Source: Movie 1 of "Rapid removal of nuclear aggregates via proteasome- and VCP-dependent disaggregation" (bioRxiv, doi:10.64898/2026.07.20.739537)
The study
The authors build an inducible system for making protein aggregates in the nucleus of living human cells without stress or disease proteins, and use it to study how cells handle such aggregates.

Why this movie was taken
The caption says only "Movie 1", with no condition label in the frames; it is most likely the basic description of the assay in untreated (no inhibitor) RPE-1 cells, but this is not stated. These cells carry a doxycycline-inducible construct, PIM-mCherry-NLS: several FKBP homodimerization domains, the red fluorescent protein mCherry and a nuclear localization signal. Adding rapalog2 links the FKBP domains so that the protein clusters. One channel is shown, apparently mCherry in inverted grey (darker means more PIM protein); there is no separate nuclear marker. The exact time of rapalog addition relative to the first frame is not given. The printed clock runs from 00:00:00 to 06:00:00 (read as h:min:s) over 37 frames, so about 10 min apart. Scale bar 20 µm.

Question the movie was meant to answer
How does the distribution of the PIM protein within the cell, diffuse or clustered, change over the hours of filming?

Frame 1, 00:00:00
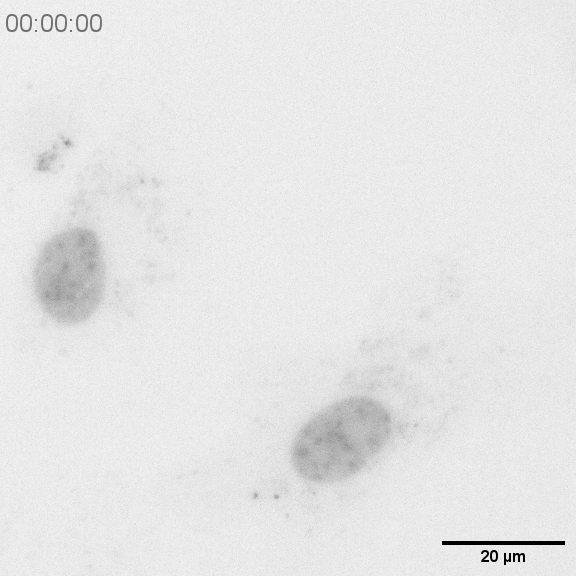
Each of the two RPE-1 cells has made PIM-mCherry-NLS from its doxycycline-induced gene, and importins have carried the protein through the nuclear pores by its localization signal. Each nucleus is therefore an oval reservoir of PIM, about 16 µm long, while the surrounding cytoplasm is almost empty. Without rapalog2, the FKBP domains should not bind one another and PIM should diffuse freely. Because each molecule carries several FKBP domains, rapalog2 can crosslink it into networks that grow into clusters. The experiment asks how living nuclei handle such an aggregate when neither stress nor a disease protein produced it.

At this moment PIM is still mostly dispersed: signal fills both nuclei to their edges, with no compact, intense clusters. The slightly denser patches inside could be nucleoli or other compartments that PIM favours, or the first small assemblies if rapalog2 is already present; without a nuclear marker or the time of addition, I can't tell.

The faint granules beside each nucleus are probably lysosomes holding degradation-resistant mCherry, or autofluorescence, rather than exported aggregates, since no nuclear aggregates are evident yet. The separate granule group above the left nucleus may belong to a neighbouring cell that expresses little PIM.

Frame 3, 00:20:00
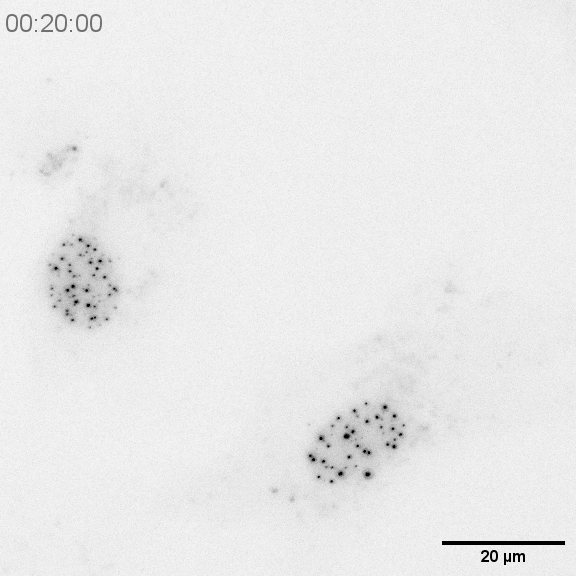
Rapalog2 is evidently acting now: within the first ten minutes PIM leaves its dispersed state and assembles into dozens of compact foci in both nuclei. The nucleoplasm between them fades as the foci darken, which fits FKBP crosslinking drawing in an existing pool rather than new synthesis. The drug crosses membranes readily, so it was probably added shortly before or after the first frame.

Foci appear throughout each nucleus rather than at one site, as expected if networks nucleate wherever PIM is abundant and each depletes its surroundings. Chromatin probably then limits their movement and keeps them apart.

The next ten minutes bring slower change. The number of foci hardly alters, roughly 40-50 per nucleus, but their summed contrast rises by about two fifths in the right nucleus and less in the left, so existing foci are still capturing free PIM or fusing. Single mergers can't be followed at this interval.

The older cytoplasmic granules do not intensify, which supports their not being rapalog-induced aggregates. However, one faint new focus appears just outside the right nucleus at 00:20. It may be a first cytoplasmic cluster, formed from PIM made but not yet imported, though leakage from the nucleus is not excluded.

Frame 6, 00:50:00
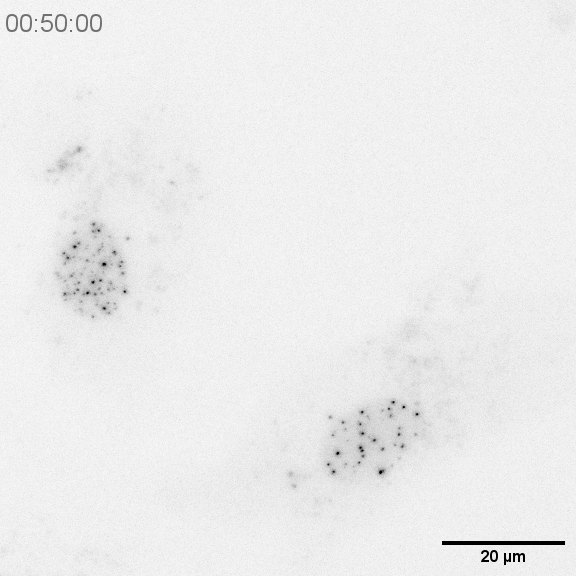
PIM stays clustered inside both nuclei, but the nuclear foci have stopped strengthening and now look smaller and weaker. The right-hand nucleus shows this best: its most intense foci thin out mainly between 00:30 and 00:40, and its summed focus contrast falls by nearly half while the number of foci drops only modestly. The left nucleus now holds many faint specks and fewer strong foci. Progressive fusion alone would not do this.

Chaperones such as HSP70 can pull apart aggregates in other systems, so active fragmentation is possible. So are loss of PIM, bleaching and a change of focus. The nucleoplasm does not refill but keeps fading, so wholesale release of PIM that stays soluble in the nucleus is unlikely.

Meanwhile each cell is building one PIM focus outside its nucleus. The right cell's was just visible at 00:20; the left cell's appears at 00:30 beyond the upper right rim. Both sit clear of the nuclear signal and roughly double in brightness between 00:30 and 00:50, while the nuclear foci weaken and the older cytoplasmic granules stay faint. Starting faint and growing in place suggests assembly in the cytoplasm rather than exit of a finished nuclear cluster. The material could be newly made PIM crosslinked before import, or small assemblies leaving the nucleus.

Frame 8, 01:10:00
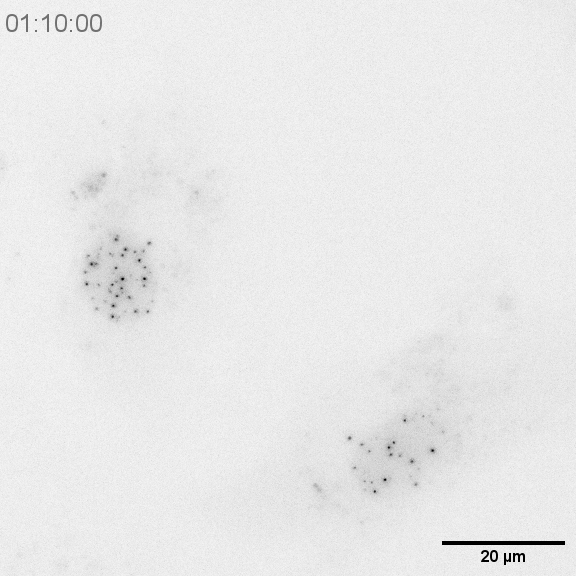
Both nuclei are losing visible PIM foci. The left nucleus goes from a dense scatter of more than fifty specks to about thirty-five well-separated foci, and the right nucleus falls to a little over twenty. The survivors do not grow visibly to match, and the prominent focus at the right nucleus's lower rim is weak or gone by 01:10, so merging alone does not easily explain the loss.

The haze left between the foci is not PIM refilling the nucleoplasm. Allowing for a step up in background across the whole field at 01:10, nucleoplasmic signal falls slightly in both nuclei. Material leaving the foci must therefore be degraded, leave the nucleus, or become too dispersed or too far out of focus to see; bleaching could also contribute.

The one focus outside each nucleus does the opposite. Both brighten by roughly half in these twenty minutes and remain clear of the nuclear edge, so PIM is accumulating at one juxtanuclear place per cell while the nuclear foci decline. Each is still small, and its source could be either newly made PIM or PIM that has left the nucleus.

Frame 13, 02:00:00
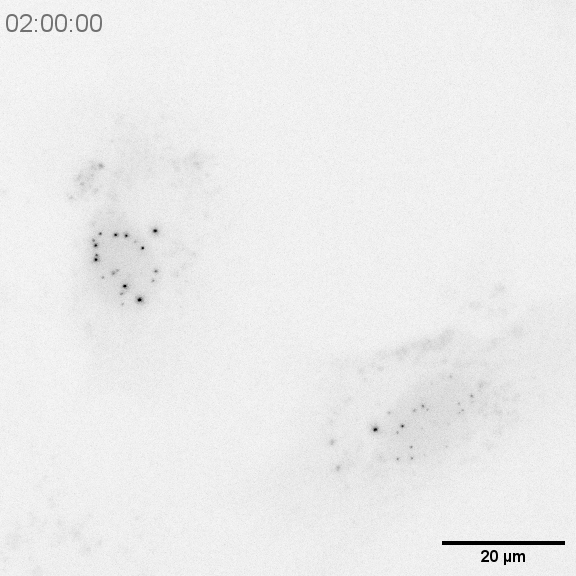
Nuclear PIM foci keep disappearing while the single body outside each nucleus grows. The left nucleus drops from about thirty-five foci to fewer than twenty, mostly by 01:30, and from 01:50 the survivors lie largely along its rim, leaving the interior sparse. Several are now larger: two neighbouring foci near its lower end at 01:40 give way to one stronger body at 01:50, probably a merger. Fusion is therefore one likely route of loss, since rapalog2-bound FKBP networks could link on contact.

The right nucleus keeps mostly small, faint foci over a fading haze, so merging alone is unlikely to explain its loss. The left cell's total PIM signal reaches its lowest level, about a fifth below 00:20, near 01:30-01:40. Degradation, bleaching or focus could account for that, whereas simple movement of PIM to the cytoplasm would leave it unchanged.

The juxtanuclear bodies, already outside the nuclei at the start of this interval, more than double in brightness at nearly the same pace in both cells. They therefore look like sites that steadily capture PIM rather than nuclear clusters just emerging. A nuclear protrusion cannot be excluded without an envelope marker, but the gap from the nuclear signal argues against it.

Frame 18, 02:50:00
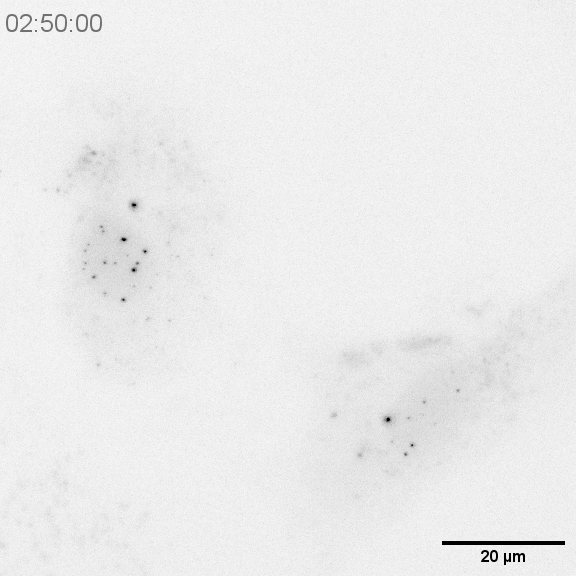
Each cell keeps one dominant PIM body beside its nucleus, and both still grow, by about a third over this interval. The left cell's now sits well clear of the nuclear haze, which makes a cytoplasmic location very likely.

One long-lived juxtanuclear body per cell suggests a collection site. In other cells, dynein gathers cytoplasmic aggregates at the centrosome into an aggresome, and rapalog2-induced PIM clusters made in the cytoplasm of HeLa cells also accumulate in the perinuclear space (PMC6185936). No centrosome marker tests this here, and no focus is seen crossing the envelope.

The supply is probably at least partly new. Total PIM signal has turned from falling to rising, by about 10-20% in each cell, and the cytoplasmic haze strengthens while the nuclear haze does not. Continued doxycycline-driven synthesis, with rapalog2 crosslinking PIM before import, would explain this. Faint specks scattered around the left nucleus, clearest at 02:50, could be small clusters of this kind, exported material, or vesicles coming into focus.

The right nucleus drops to fewer foci. The left shows no clear net loss, and its rim-like pattern loosens after 02:10. A close pair there at 02:40 becomes one elongated body at 02:50, probably by fusion.

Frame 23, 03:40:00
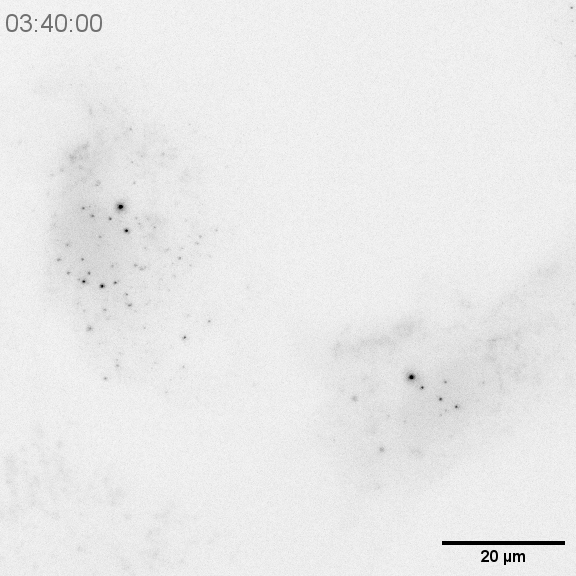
PIM clusters are multiplying in the left cell's cytoplasm without a matching loss from its nucleus. Compact specks outside the nuclear haze roughly double between 02:50 and 03:40, mainly on the right and lower sides, some about 20 µm from the nuclear centre and so well into the cytoplasm. The nuclear region still holds about sixteen foci throughout. These withdraw from its interior and ring the haze from 03:10 to 03:30, so the peripheral arrangement returns; by 03:40 several strong rim foci are gone or weaker.

Clusters gathering at the envelope and then leaving, whole or in pieces, could contribute, though no crossing is seen. But total signal and cytoplasmic haze also climb by about a fifth to a quarter, so movement out of the nucleus cannot be the whole explanation. Newly made PIM crosslinked by rapalog2 before import would account for both, and such clusters would be too large to pass the pores. Some specks could instead be mCherry-containing vesicles.

Both dominant juxtanuclear bodies persist and grow by a further fifth or so. In the right cell, a small focus touches the body at 03:20 but lies apart by 03:40, among a short row of foci, so contact does not always lead to stable fusion, if it is the same focus.

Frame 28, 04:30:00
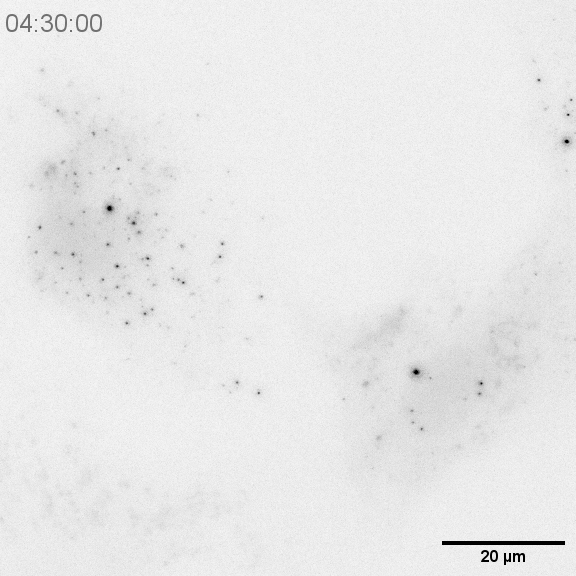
PIM clusters now fill more of the left cell's cytoplasm rather than all collecting in the juxtanuclear body. Discrete specks outside the nuclear region rise from about sixty to about ninety and many brighten, clearest from 04:00 to 04:20. By 04:30 a few lie 30-40 µm from the nuclear region, probably in a thin extension of this cell. Such distances suggest microtubule transport or cytoplasmic flow, or assembly in place from PIM made nearby, but 10-minute sampling shows no runs. The strong focus at the lower end of the nuclear region is gone by 04:20, when many specks are of similar size; it may have broken up or moved out of focus.

Both dominant bodies persist but now grow by only about a tenth, although their saturated cores hide some gain. Capture is therefore slowing, or more PIM is being held in separate specks. The right cell's few small foci keep changing place. A third cell, entering from the right at about 04:10, also carries one dominant body with smaller foci, making this organization less likely to be peculiar to two cells.

The nucleus itself is harder to delimit. Its haze, once several times that of the cytoplasm around it, is now only about one and a half times as strong in each cell, so specks lying over it cannot be assigned to the nucleus. Soluble NLS-bearing PIM should concentrate in the nucleus, so a growing cytoplasmic haze suggests small assemblies too large to import, or unresolved clusters above and below focus.

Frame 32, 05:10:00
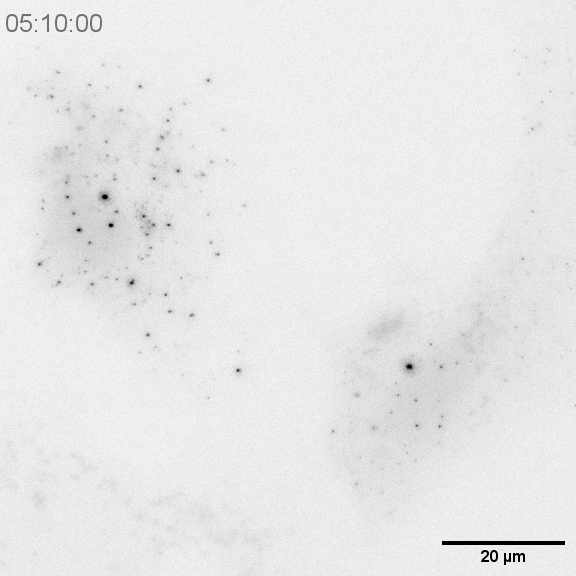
PIM clusters now occupy most of the left cell's cytoplasm. Specks that lay mainly beside and below the nuclear region also appear above it, clearest from 05:00, and both their number and their summed contrast rise. Transport or cytoplasmic flow may spread them, but fresh assembly across the cytoplasm would look the same at this interval. In the nuclear region a few foci strengthen by 05:00. Clustering or fusion could explain this, but these foci could lie inside the nucleus or over it.

Fusion looks unsettled: a strong focus near the lower nuclear edge is single at 04:50, a pair at 05:00 and single again at 05:10, if it is the same material. The dominant body is double-lobed at 04:40, then more compact and about a tenth brighter than at 04:30, which fits a small capture.

A loose knot of fine specks persists beside the nuclear region, separate from that body. It is a possible rival for the centrosomal site, although unlike the dominant body it has not condensed.

The right cell keeps its dominant body and shows more scattered faint specks from 05:00. The third cell's dominant body has left view by 04:50, so its fate is unknown.

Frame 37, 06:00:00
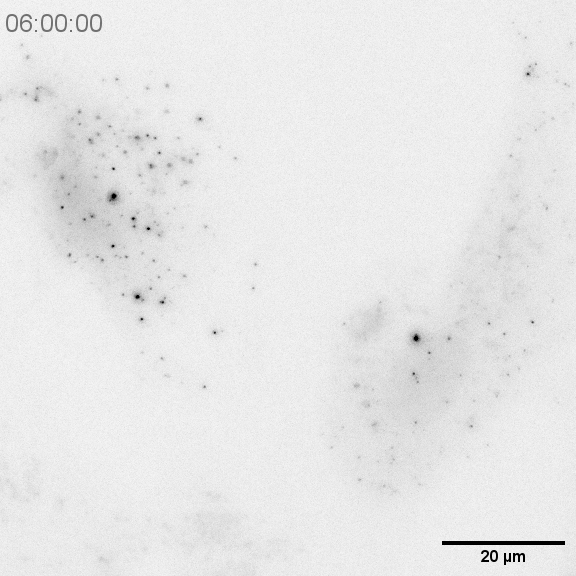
By the end of filming, PIM remains clustered but is spread through the cytoplasm of both cells, with one dominant body in each. The dense nuclear pool of the first frame has not re-formed, so the cell no longer confines its PIM to the nucleus. This is not simple transfer: by 05:40 the left cell's total PIM signal stands about 80% above its minimum near 01:40, and foci over its nuclear region have not fallen since then. Continued synthesis with crosslinking before import probably supplies much of the cytoplasmic material. Exit of nuclear PIM may add to it, but without an envelope marker neither crossing nor complete nuclear clearance is shown.

In the left cell, small clusters keep rearranging. A strong focus below the dominant body is present at 05:20 but absent there by 05:30, so it moved, split or left focus. The dominant body persists, with small material adjoining it at 05:50-06:00 that could be captured by crosslinking, but its brightness is now almost level. The loose speck knot scatters after 05:10, making it an unlikely stable collection site.

The right cell's body shifts about 5 µm, mostly after 05:20, while a nearby granule patch moves differently. Transport or cytoplasmic flow could carry it, so it isn't rigidly anchored. Specks also appear along that cell's extension.

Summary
RPE-1 cells import PIM-mCherry-NLS into the nucleus, where rapalog2 can crosslink its FKBP domains into networks. At 00:00 PIM was dispersed through two nuclei. By 00:10-00:20 it had condensed into roughly 40-50 foci per nucleus as the nucleoplasm faded. The nuclear foci then weakened and thinned out, to about twenty by 01:30 in the left nucleus, and to fewer than twenty by 02:00 and about ten by 02:50 in the right. Fusion, dissolution, degradation, exit, bleaching and focus could all contribute, and only a few apparent mergers were seen. Meanwhile one faint focus appeared outside each nucleus (00:20 in the right cell, 00:30 in the left) and grew at nearly the same pace in both, more than tenfold overall, fastest before 02:00 and almost level by 06:00. From about 02:30 specks multiplied through the left cell's cytoplasm, reaching about a hundred by 04:40; the right cell gained fewer and fainter ones. Total PIM signal fell until about 01:40, then rose again by about 80% in the left cell and at least a quarter in the right, with a stronger cytoplasmic haze. Cytoplasmic assembly, probably fed largely by newly made PIM crosslinked before import, is therefore at least as likely as export of nuclear clusters.

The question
The movie clearly shows PIM going from diffuse to clustered: it fills the nuclei at 00:00, forms foci by 00:10-00:20, and is still clustered at 06:00, though a diffuse haze accompanies the clusters. The distribution also changes clearly, from almost wholly nuclear to spread through nucleus and cytoplasm, with one dominant juxtanuclear body per cell. Whether PIM moves out of the nucleus is not answered. Most left nuclear foci vanish an hour or more before cytoplasmic specks multiply, and from 01:30 the number over the nuclear region stays near twenty while cytoplasmic specks rise several-fold. No crossing is seen, and later foci over the nucleus cannot be separated from those inside it. Two main cells, with no control, limit generality.

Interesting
1. PIM clusters come to lie in the cytoplasm without division: neither main cell visibly rounds up or divides. They could assemble there from new protein, or nuclear PIM could leave by disassembly and export, envelope budding or local rupture. The early start and steady growth of the outside body, and the rise in total signal, make me favour assembly in the cytoplasm for much of it, with moderate confidence. Photoconverting the nuclear PIM at the start, blocking synthesis with doxycycline washout or cycloheximide, and lamin and cGAS rupture reporters in fast z-stacks would distinguish them.

2. Each main cell keeps one dominant body, and a third cell briefly showed one too. It could be an aggresome-like collection site, or simply the largest cluster capturing others. PIM clusters made in the cytoplasm of HeLa cells also gather near the nucleus (PMC6185936). I am confident it persists and grows, but not about its identity. A centrosome marker, dynein inhibition and nocodazole would test this.

3. The left cell ends with many more cytoplasmic specks than the right, although both nuclei began with similar signal and both dominant bodies grew alike. Its larger late rise in total signal points to more synthesis, but clearance, fragmentation or focal depth could differ too. The difference is clear, its cause unknown. Volumetric PIM measurements in many cells, after doxycycline washout and with HSP70, proteasome or autophagy inhibitors, would help separate these.

